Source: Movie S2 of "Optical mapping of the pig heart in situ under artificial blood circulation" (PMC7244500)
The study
The authors adapt optical mapping, which films a voltage-sensitive fluorescent dye with a fast camera, to the heart of an anaesthetised open-chest pig, with the heart left in the body.

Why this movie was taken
It is one of a series (S2 to S6) in which the same type of recording is made at different pacing periods; here the heart is stimulated every 500 ms. The pig is on cardiopulmonary bypass, and blebbistatin was given with the dye to suppress contraction. The dye, di-4-ANBDQBS, reports membrane voltage through changes in fluorescence. The imaged anterior surface includes the right ventricle, anterior interventricular sulcus and left ventricle, but these are not labelled in the frames. Left (green): excitation 532 nm, emission 640 nm. Middle (red): excitation 660 nm, emission 720 nm. Right (blue): ratiometric signal from the two. Green light penetrates the heart wall less deeply than red. The colours are display scales. Frames are 2 ms apart; the printed clock runs from 2 to 1000 ms. Scale bar 10 mm.

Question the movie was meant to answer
How does electrical excitation spread over the heart surface at this pacing period, and how do the green-excited, red-excited and ratiometric recordings compare?

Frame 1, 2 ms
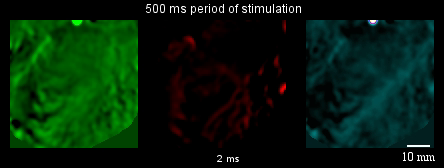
The ventricular muscle here appears to be at rest between paced beats, with no coherent depolarization front in any of the three recordings. The anterior wall is a sheet of cardiomyocytes coupled by gap junctions. When one cell fires, sodium channels open, membrane voltage jumps within a few milliseconds, and local current brings its neighbours to threshold. A calcium-supported plateau then holds them depolarized, and refractory, for a few hundred milliseconds in large mammals. Pacing every 500 ms tests whether this tissue recovers in time to conduct each beat, and by what route. Bypass keeps the heart perfused, while blebbistatin blocks myosin, largely separating voltage from contraction.

Di-4-ANBDQBS in the membranes reports voltage. Excitation at 532 nm samples mainly superficial muscle and 660 nm reaches deeper, so the two may differ in timing; their ratio should cancel shared motion and dye-loading effects.

The 532 nm and ratio signals are low and uneven, and the 660 nm signal is confined to thin, branching strands. Those strands are probably coronary vessels or tissue edges shifting slightly, rather than excited muscle. One compact spot at the upper border is intense at 532 nm and in the ratio but absent at 660 nm; it could mark the pacing site or be an edge artefact, and only later frames can tell.

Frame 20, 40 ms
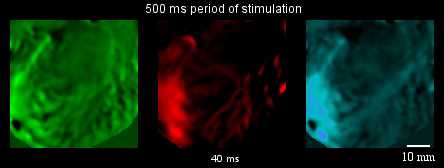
A paced beat has now entered the imaged muscle from one lower edge of the field, and depolarization is spreading from cell to cell into the resting wall. The ratio signal first rises there around 14 ms, beside a small spot that stays dark (possibly the pacing electrode), and the 660 nm signal is clear by 22 ms. By 40 ms the excited zone has run about 23 mm along that edge but only about 12 mm inward, apparent speeds of roughly 1 and 0.7 m/s. Other pig epicardium conducts at about 0.65 m/s along and 0.27 m/s across the fibres (PMC6553519). The unequal spread therefore fits fibre-guided gap-junctional conduction, while the high speeds suggest that deeper or oblique activation stretches the pattern.

The 532 nm signal roughly doubles beside the spot and reaches half its rise at about the same time as the other two, so superficial and deeper muscle activate nearly together. The branching 660 nm strands ahead of the front have not changed, supporting a non-electrical origin. The upper-border spot vanished by about 10 ms without launching a wave, so it is not the pacing site; it could be a stimulus marker, because other mapping with this dye put a small light in the field for that purpose (PMC4400155).

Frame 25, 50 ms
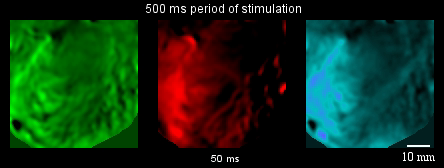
The depolarization wave is still advancing into resting ventricular muscle, and the muscle it excited first stays depolarized behind it, as expected during the calcium-supported plateau. In the ratio signal the front moves inward by roughly 9–10 mm in 10 ms, an apparent 0.9–1 m/s, faster than the 0.7 m/s seen inward at first. Along the field's side edge the upper muscle lights up over some 15 mm in the same time. That is fast for cell-to-cell spread, so a broad front probably reached this strip obliquely, from beyond the field or from deeper layers.

By 46–50 ms the ratio also rises along more than 20 mm of the lower border, ahead of the main front and almost simultaneously along its length. A second, broad front is therefore entering from that side. It could be the paced wave coming round the border out of view, or breakthrough from deeper muscle or Purkinje fibres.

The three recordings agree on where the front is: the 532 nm signal has completed at least as much of its local rise as the 660 nm and ratio signals. Superficial and deeper muscle thus fire within a few milliseconds of each other here. The far wall remains at rest.

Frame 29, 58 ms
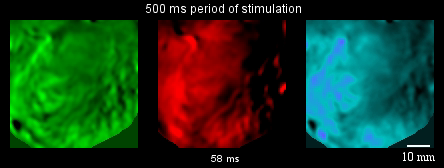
Depolarization now takes in much of the central wall, and it sweeps the upper centre too fast to be explained by surface conduction alone. There, all three signals rise across roughly 15–20 mm within 8 ms, an apparent speed of about 1.5–2 m/s, against about 0.65 m/s along fibres in other pig epicardium (PMC6553519). The front is therefore probably reaching this area obliquely from deeper layers. In sheep and other hoofed mammals Purkinje fibres run into the ventricular wall (PMC12259691), so they could be feeding it in the pig, although light scattering also broadens the signal.

The second front moves roughly 9 mm inward from the lower border between 50 and 58 ms, about 1 m/s, keeping a broad edge. The ratio becomes intense in one patch behind it, but the excited zone is wider than that patch. Such a moving, border-parallel front favours a wave arriving from beyond the field over a small local breakthrough, without excluding a deep source.

The 532 nm signal more than doubles at the lower border and passes about half its rise in the upper centre, so superficial muscle fires with the deeper layers. The muscle excited first stays depolarized, while the far side remains largely at rest, its 660 nm islands unchanged.

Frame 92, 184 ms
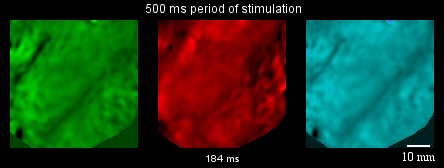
The whole imaged wall has now fired and is in a slowly falling plateau. The far side was excited from two directions. The second front climbs from the lower border at about 0.9 m/s and depolarizes the lower far side by about 64–68 ms, while the main front arrives across the centre. The two meet near an oblique band at about 60–66 ms, and the upper far edge fires last, at about 80–95 ms. Activation of the field thus took about 75 ms. Where fronts meet, each runs into refractory muscle, so neither continues.

The ratio and 660 nm signals then fall slowly without a sharp front, as expected while calcium current wanes and potassium current grows. At 184 ms the ratio is still well above rest.

The oblique band stays dim across the excited wall, possibly fat and vessels of the interventricular sulcus, which contribute little voltage signal.

The 660 nm islands brightened as the far side activated, so they are not purely non-electrical, as I had suggested. The gaps between them keep filling until about 184 ms, too slowly for an upstroke, so motion or scattered light probably adds there. From about 60 ms an upper near strip turns from bright to dark at 532 nm while it stays bright at 660 nm, probably residual contraction that the ratio does not cancel.

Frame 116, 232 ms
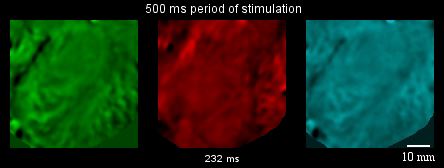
The ventricular wall is now repolarizing in overlapping patches, probably moving from late plateau into the final phase as calcium current wanes and outward potassium current takes over. All three signals fall from 184 to 232 ms, and the 532 nm signal loses about 40% of its upstroke amplitude, with no sharp front retracing the activation path. The order is uneven, however. By 232 ms the near edge beside the electrode and the lower border have lost about half or more of their ratio signal and the upper centre nearly half. The middle has lost less and the upper far side has hardly begun. In rat hearts early-activated cells have longer action potentials, which evens out recovery, but in pig tissue that coupling is weak (PMC3792354), so late-activated muscle here could be expected to recover late.

The oblique band loses contrast as muscle on both sides dims toward it, supporting tissue that contributes little voltage signal, such as sulcus fat and vessels.

Fine branching strands sharpen at 532 nm and in the ratio, and a bright spot appears beside the dark one by about 200 ms. Residual contraction shifting vessels and edges probably explains both, so the ratio does not cancel all motion.

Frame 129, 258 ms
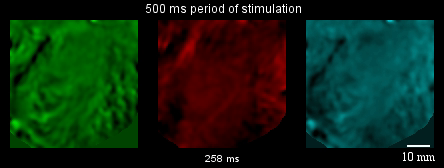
Ventricular muscle is now well into final repolarization, with outward potassium current probably pulling membrane voltage down faster than during the late plateau. The signals fall across most of the wall, and the order seen earlier sharpens. From about 246 ms the lower near edge, where the beat entered, becomes darkest at 660 nm, and this zone grows by 258 ms. The upper centre and the lower border are close behind, while the middle and the far side, activated last, keep more signal. Recovery therefore follows the activation path loosely, as patches rather than a sharp front. At the entry edge about 220 ms separate excitation from 80% recovery, so the muscle should be excitable again before the next stimulus.

The 532 nm signal falls too, by about a quarter of its upstroke amplitude in 26 ms, and in the near edge and upper centre it tracks the other two. Superficial muscle is thus repolarizing together with the deeper layers. The oblique upper near strip stays bright at 660 nm but dark at 532 nm, so residual motion or a vessel probably still distorts it, and local recovery times there are unreliable.

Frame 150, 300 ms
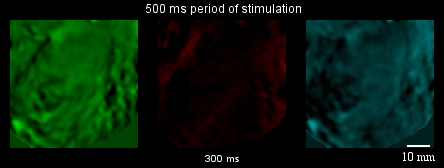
Most of the ventricular muscle is completing final repolarization, probably as delayed-rectifier and then inward-rectifier potassium currents return it to resting voltage. The 660 nm signal falls fastest from 258 to about 286 ms and is almost gone from the centre by 300 ms. Recovery spreads in broad patches: the near edge, upper centre and lower border darken first, then the middle, while the upper far side keeps the most 660 nm and ratio signal. Across the wall, later-excited muscle tends to recover later while action potential duration shows no clear trend with activation time. Much of the far side's lag thus fits late activation and does not require longer action potentials, although the slowly changing signal in the upper far corner is a poor guide to voltage. With about 200 ms before the next stimulus, most of the muscle should be excitable in time.

The 532 nm signal has little left to lose and settles near its resting level over most of the wall. It creeps up only in places, mainly near the side edge and along the upper near strip. There residual contraction or baseline drift probably masks superficial recovery. The bright and dark spots at the lower near edge persist, so motion has not fully settled.

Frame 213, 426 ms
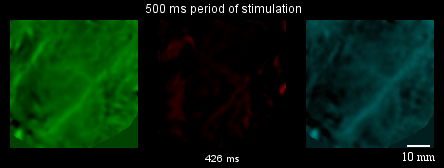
The ventricular muscle has finished repolarizing and is now electrically quiet, in diastole. The 660 nm signal drains away until almost nothing is left by about 362 ms, with the far side, which fired last, among the last areas to fade. No new front follows, so the muscle probably rests near its potassium-set potential, regaining sodium-channel availability before the next stimulus, expected about 70 ms from now.

What changes next is probably mechanical. As repolarization ends, residual contraction seems to relax: the 532 nm texture smooths, and the oblique upper near strip flips from dark to bright. From about 384 ms, branching strands and near-side patches reappear at 660 nm without a matching ratio rise or travelling wave, resembling the pattern at 2 ms. This favours wall position, or possibly vessel filling, over voltage.

The oblique band, dim during the plateau, now stands out at 532 nm and in the ratio, with a curved branch joining it. Together with the 660 nm strands it closely resembles the coronary tree that fills first in the study's dye-loading film (Movie S10). It is therefore probably a large artery in the interventricular sulcus with its branches, and it shows that the ratio still carries non-electrical signal.

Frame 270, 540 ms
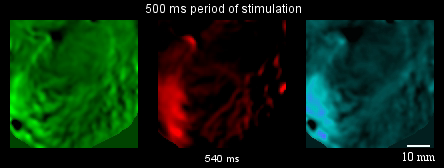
A second paced beat has captured the ventricle, and depolarization again spreads from the lower near edge, so this muscle recovered in time to conduct at 500 ms. By 522 ms the ratio rises in a ring around the small dark spot, which makes that spot the likely pacing electrode. By 540 ms excited muscle reaches about 22 mm along the edge but only about 12 mm inward. The edge advance is again roughly 1 m/s, and the unequal spread fits faster conduction along fibres, though a deeper route probably contributes to so high a speed. The 660 nm and ratio signals agree on this zone. The 532 nm signal rises strongly beside the electrode too, so superficial muscle is taking part.

The upper-border spot returns from about 496 to 508 ms, roughly one period after its first appearance, and launches no wave. It is therefore probably a stimulus-timing marker, such as the small light used for that purpose in other work with this dye (PMC4400155).

Before capture, vessel-like strands at 660 nm and texture at 532 nm sharpen across resting muscle, probably from slow wall movement or vessel filling.

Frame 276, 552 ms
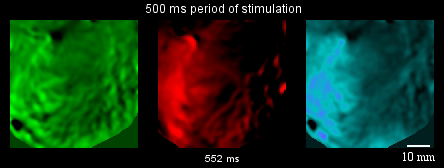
The second paced wave is following the same route as the first, with nearly the same timing, so the ventricle conducts this beat without visible sign of incomplete recovery. In the ratio signal, the front moves roughly 10–14 mm inward in 12 ms, an apparent 0.9–1.2 m/s, as fast as in the first beat. This suggests that sodium channels and gap-junctional coupling support similar conduction on both beats.

The upper near muscle again brightens almost together, over 15 mm or more between about 544 and 552 ms. As before, a broad front arriving obliquely or from deeper layers would explain this better than spread along the edge alone.

The second front enters again along the lower border at about 548–552 ms, over more than 20 mm at once and one pacing period after its first appearance. A reproducible path therefore feeds it, but timing alone cannot separate Purkinje or deep entry from a wave coming round the border.

All three recordings place the main front similarly, and the 532 nm signal again completes most of its rise behind it, so superficial and deeper muscle fire nearly together. The far wall remains at rest, its 660 nm islands unchanged.

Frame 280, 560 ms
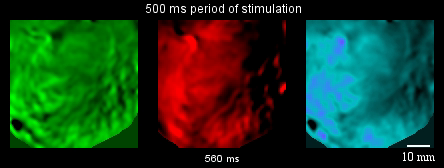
The second beat now reaches the upper central wall and the lower-border muscle at nearly the same delays as the first, so the fast spread there is a repeatable feature of this paced activation. From 552 to 560 ms, the upper centre depolarizes almost together over roughly 15 mm in all three signals, again too fast for ordinary surface conduction alone. It brightens gradually, taking about 8 ms for most of its rise, whereas a single myocyte's upstroke takes only one or two. The dye signal probably averages cells firing in sequence along and beneath the surface, as found with this dye in rabbit heart (PMC4400155), which would fit a wave rising obliquely from below.

The lower-border front climbs about 8–9 mm into the wall, with its strongest ratio in one patch by 558–560 ms. At mid-height the main front advances about 7 mm, but less just below that, where the oblique zone ahead of both fronts stays weaker. The two fronts are therefore closing on this zone from the near side and from the lower border. Separate entry of the lower front, or a wave coming round the border, both remain possible. At 532 nm the upper centre has passed about two thirds of its rise, so superficial muscle joins in, while most of the far wall is still at rest.

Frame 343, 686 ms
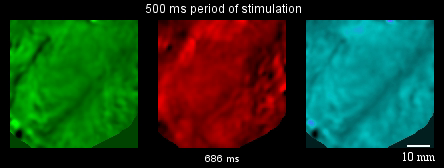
The second beat has finished exciting the imaged wall, and the muscle has passed into a slowly falling plateau. The front from the lower border climbs through the lower far side by about 564–568 ms and meets the main front near the oblique band, and the upper far edge fires last, by about 580–596 ms. These are the same steps as in the first beat, roughly one pacing period later. No area drops out, so there is no visible conduction block or alternation over these two beats. The strongest ratio patches then fade gradually on both sides of the band, with no recovery front. This probably reflects waning calcium current against growing potassium current.

Residual contraction appears to follow excitation: from about 622 ms the upper near strip sharpens into a dark line at 532 nm and in the ratio, and the electrode's dark spot shrinks and shifts. Contraction is therefore reduced, not abolished. At 660 nm, gaps between the far-side islands keep filling while the ratio changes little or falls, too slowly for an upstroke, so motion probably contributes there. A far-side patch at 532 nm fades alongside the ratio, which could be superficial voltage or motion.

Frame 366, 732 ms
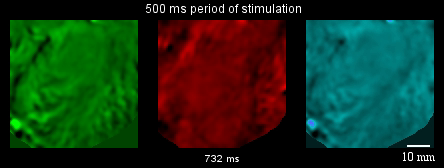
The ventricular muscle is leaving the plateau of the second beat, and it does so on nearly the same schedule as in the first. The ratio and 660 nm signals fall together across the wall from 686 to 732 ms, most clearly after about 710 ms, with no travelling recovery front. This matches the decline at 184–232 ms, so action potential duration looks similar on both beats, with no obvious alternans. Calcium current is probably giving way to outward potassium current again. The near edge darkens most in the ratio, while the lower far side, excited later, stays somewhat brighter. The oblique band again fades as muscle on both sides dims toward it.

Curved striations sharpen in the near-side muscle at 532 nm and in the ratio, but hardly at 660 nm. They are probably superficial vessels or fibre bundles shifted by residual contraction. Because the two excitations sample different depths, such surface movement may not cancel, leaving local recovery times near the electrode uncertain.

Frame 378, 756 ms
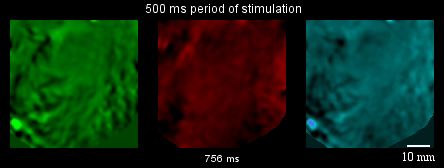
The ventricular muscle is entering final repolarization of the second beat, with outward potassium current probably now dominating and pulling the membrane down faster. The 660 nm and ratio signals fall across the wall between 732 and 756 ms, and the loose order of the first beat returns. The near edge beside the electrode darkens first, from about 740–744 ms. The upper centre and lower border follow, while the far side, excited last, keeps more signal. The near edge showed the same change at 246–258 ms, so local recovery again comes roughly 230 ms after excitation, with no visible alternans.

That repeatability does not prove the pattern is purely electrical, because contraction also recurs with each beat. The 532 nm texture sharpens on both sides while voltage falls, and similar streaks break up the ratio near the electrode. Residual contraction therefore probably outlasts the plateau, as mechanical events normally lag voltage. The smoother central decline, shared by 660 nm and the ratio, is the safer sign of repolarization.

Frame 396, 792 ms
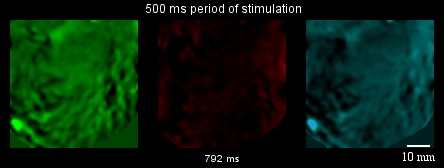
The ventricular muscle is completing final repolarization of the second beat, probably as delayed-rectifier and then inward-rectifier potassium currents return it to rest. The 660 nm signal drains from most of the wall between 756 and 786 ms, matching the fall 500 ms earlier, so action potential duration again shows no visible alternans. The near edge and then the upper centre empty first, clearly by about 774 ms, while the lower centre dims several milliseconds later. The upper far side, the last area to fire, keeps the most 660 nm and ratio signal at 792 ms. This gradient fits the order of activation, and about 205 ms remain before the next expected stimulus.

The near-edge and lower-border ratio return to resting level, but the centre and far side remain somewhat above theirs. The 532 nm signal is nearly back to rest, dimming slightly over more of the wall than it brightens, while its texture sharpens, especially on the lower far side. Residual contraction or baseline drift probably contributes, so lingering ratio signal is not proof of depolarized muscle. The upper near strip breaks up at 660 nm, perhaps as repolarization and wall motion combine.

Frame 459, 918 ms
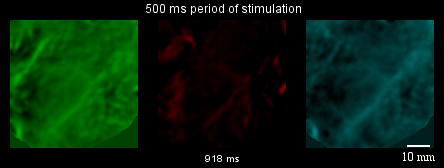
The ventricular muscle has returned to electrical diastole after the second beat, and mechanical relaxation is following. The 660 nm signal drains from the far side, again among the last areas to recover, and is nearly gone from most of the wall by about 834–854 ms, about one pacing period after the same step in the first beat. No new front appears, so sodium channels are probably regaining availability before the stimulus expected near 997 ms.

Surface texture at 532 nm outlasts this, smoothing on the near side mainly between 854 and 898 ms, while the bright spot beside the electrode fades later. Relaxation should lag voltage because the sarcoplasmic reticulum must first take calcium back up and remaining cross-bridges detach.

As the wall settles, near-side patches return at 660 nm by 854 ms and branching strands by 898 ms, without a matching ratio wave. One strand overlies the oblique band seen at 532 nm and in the ratio, again matching the coronary artery and branches that fill in the study's dye-loading film (Movie S10).

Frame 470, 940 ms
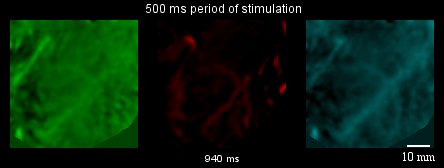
The ventricular muscle stays electrically at rest, about 60 ms before the next expected stimulus, while the wall seems to be changing slowly in position or blood content. No depolarization front crosses it, so sodium channels probably continue to regain availability as inward-rectifier potassium current holds the membrane near rest.

Over these 22 ms the branching 660 nm strands sharpen gradually, and an arc joins them across the centre, forming a tree that looks like coronary branches. The near-side 660 nm patches narrow and dim meanwhile. Such opposite, fixed-pattern changes fit tissue edges shifting as relaxation finishes, or vessels refilling as the muscle squeezes them less; these frames cannot separate the two.

At 532 nm the oblique band loses contrast and the upper far wall smooths, while the ratio keeps the band and gains a brighter upper near strip. The two excitations therefore see different non-electrical changes, which the ratio does not cancel. Similar strands sharpened before the second beat, suggesting this recurs each diastole.

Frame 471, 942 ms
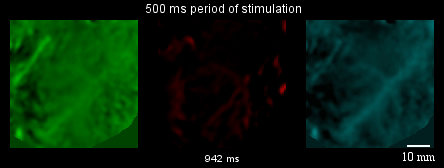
The ventricular muscle stays in electrical diastole: the 532 nm pattern is essentially unchanged from 940 ms, with no new depolarization front. That recording is the only one to trust here. The 660 nm and ratio images drop abruptly within this single 2 ms step, over near-side patches, arc and branching strands alike, and become those already shown at 442 ms, one pacing period earlier. The drop is therefore a join in the film, with no bearing on relaxation, coronary refilling or membrane voltage.

A true upstroke can begin within 2 ms, but on the earlier beats it spread as a growing zone from the electrode in all three recordings, and nothing like that appears at 532 nm. The breaking up of the upper near 660 nm patch and the fading of the ratio strip also belong to the join. They do not undo the gradual sharpening of strands seen up to 940 ms, which was continuous. What can be concluded is narrow: superficial muscle remains unexcited, about 55 ms before the next expected stimulus.

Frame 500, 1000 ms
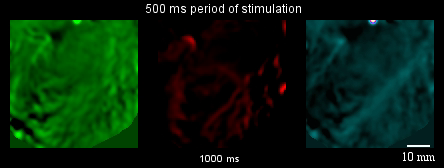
The superficial ventricular muscle stays at rest until the third stimulus is due, but only the 532 nm recording can show it. The 660 nm and ratio images from 942 to 1000 ms repeat those of 442–500 ms, so their brightening strands and their border spot are not new events. At 532 nm the upper-border spot comes back at about 998 ms, some 500 ms after its last appearance and again with no wave around it, which strengthens its reading as a stimulus-timing marker. No depolarization has yet spread from the electrode, and since earlier beats took about 12–20 ms to appear, this frame cannot show whether the third captures.

Meanwhile the wall probably shifts or deforms. From about 962 ms the electrode's dark spot re-emerges at 532 nm, the upper near strip breaks up, and curved striations sharpen beside it, as they did before the second beat. This happens without excitation, so my attribution of such texture to residual contraction was too narrow. Late passive filling, atrial contraction or coronary refilling could each contribute, and this movie cannot choose between them. How well the ratio removes this movement cannot be judged over these frames.

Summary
Cardiomyocytes conduct each paced beat through gap junctions: sodium current fires one cell, local current recruits the next, a calcium-supported plateau follows, and potassium currents restore rest. Two beats completed this cycle. In each, depolarization left the near edge, beside the probable electrode, by about 14–22 ms after the clock's 0 or 500 ms. It ran at an apparent 1 m/s along that edge and about 0.7 m/s inward, then faster across the upper centre. From about 46–50 ms a second, broad front entered along the lower border and climbed at about 0.9 m/s. The two met near the oblique band at about 60–66 ms, and the upper far edge fired last, at about 80–95 ms. The wall then held a slowly falling plateau. Repolarization came in broad patches, with the near edge, lower border and upper centre early and the upper far side late. The wall was electrically quiet by about 350 ms into each cycle. Activation times of the two beats differed by only about 2 ms, and no block or alternans was visible. Surface texture kept changing after repolarization, so blebbistatin probably left some contraction, while filling or coronary flow may add to it. From 942 ms the 660 nm and ratio images repeat those of 442–500 ms, so only the 532 nm recording covers the end, and third-stimulus capture is not shown.

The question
The movie answers the first part well. Excitation spreads from the near edge and, slightly later, from the lower border (14–95 and 514–596 ms), the same way on both beats. The companion recording at 400 ms (Movie S3) gives nearly the same activation map. All three recordings carry the action potential. The 532 nm signal reaches half its rise about 1–2 ms before the 660 nm signal, and the 660 nm upstroke tends to be slower (about 10 against 8 ms from 20 to 80%). That would fit a deeper, larger sampled volume at 660 nm, although recording differences could also produce it. At 532 nm, strong texture and residual motion distort plateau and recovery, especially near the electrode and along the upper near strip. The 660 nm signal shows repolarization more smoothly but carries vessel-like strands and islands at rest. The ratio gives a clear front in both beats, yet its fine texture follows that at 532 nm, so it reduces artefact incompletely. Separate display scales prevent comparison of amplitudes, and surface images cannot settle the depth of the route.

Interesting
First, the upper centre is crossed at about 1.5–2 m/s, against about 0.65 m/s along fibres in other pig epicardium (PMC6553519), and a second front arrives from the lower border ahead of the main one, on both beats. Deep or Purkinje-fed activation could explain this, as could a wave coming round the border. The timing is fairly certain, the route is not. Plunge electrodes, endocardial mapping or pacing from other sites could separate these.

Second, late-activated muscle tends to recover late, while action potential duration shows no clear trend with activation time. Pig tissue elsewhere also shows only weak coupling of the two (PMC3792354), so conduction may set much of the dispersion of recovery. Confidence is moderate to low, because motion distorts recovery locally. Duration maps checked with monophasic action potential electrodes, over several pacing periods, would test it.

Third, the oblique band and branching 660 nm strands resemble the coronary tree that fills in the study's dye-loading film (Movie S10), and the strands return in each diastole without a voltage wave. That they are vessels is likely; whether they refill or merely shift as muscle relaxes is open. Altered pump flow and motion tracking would discriminate.

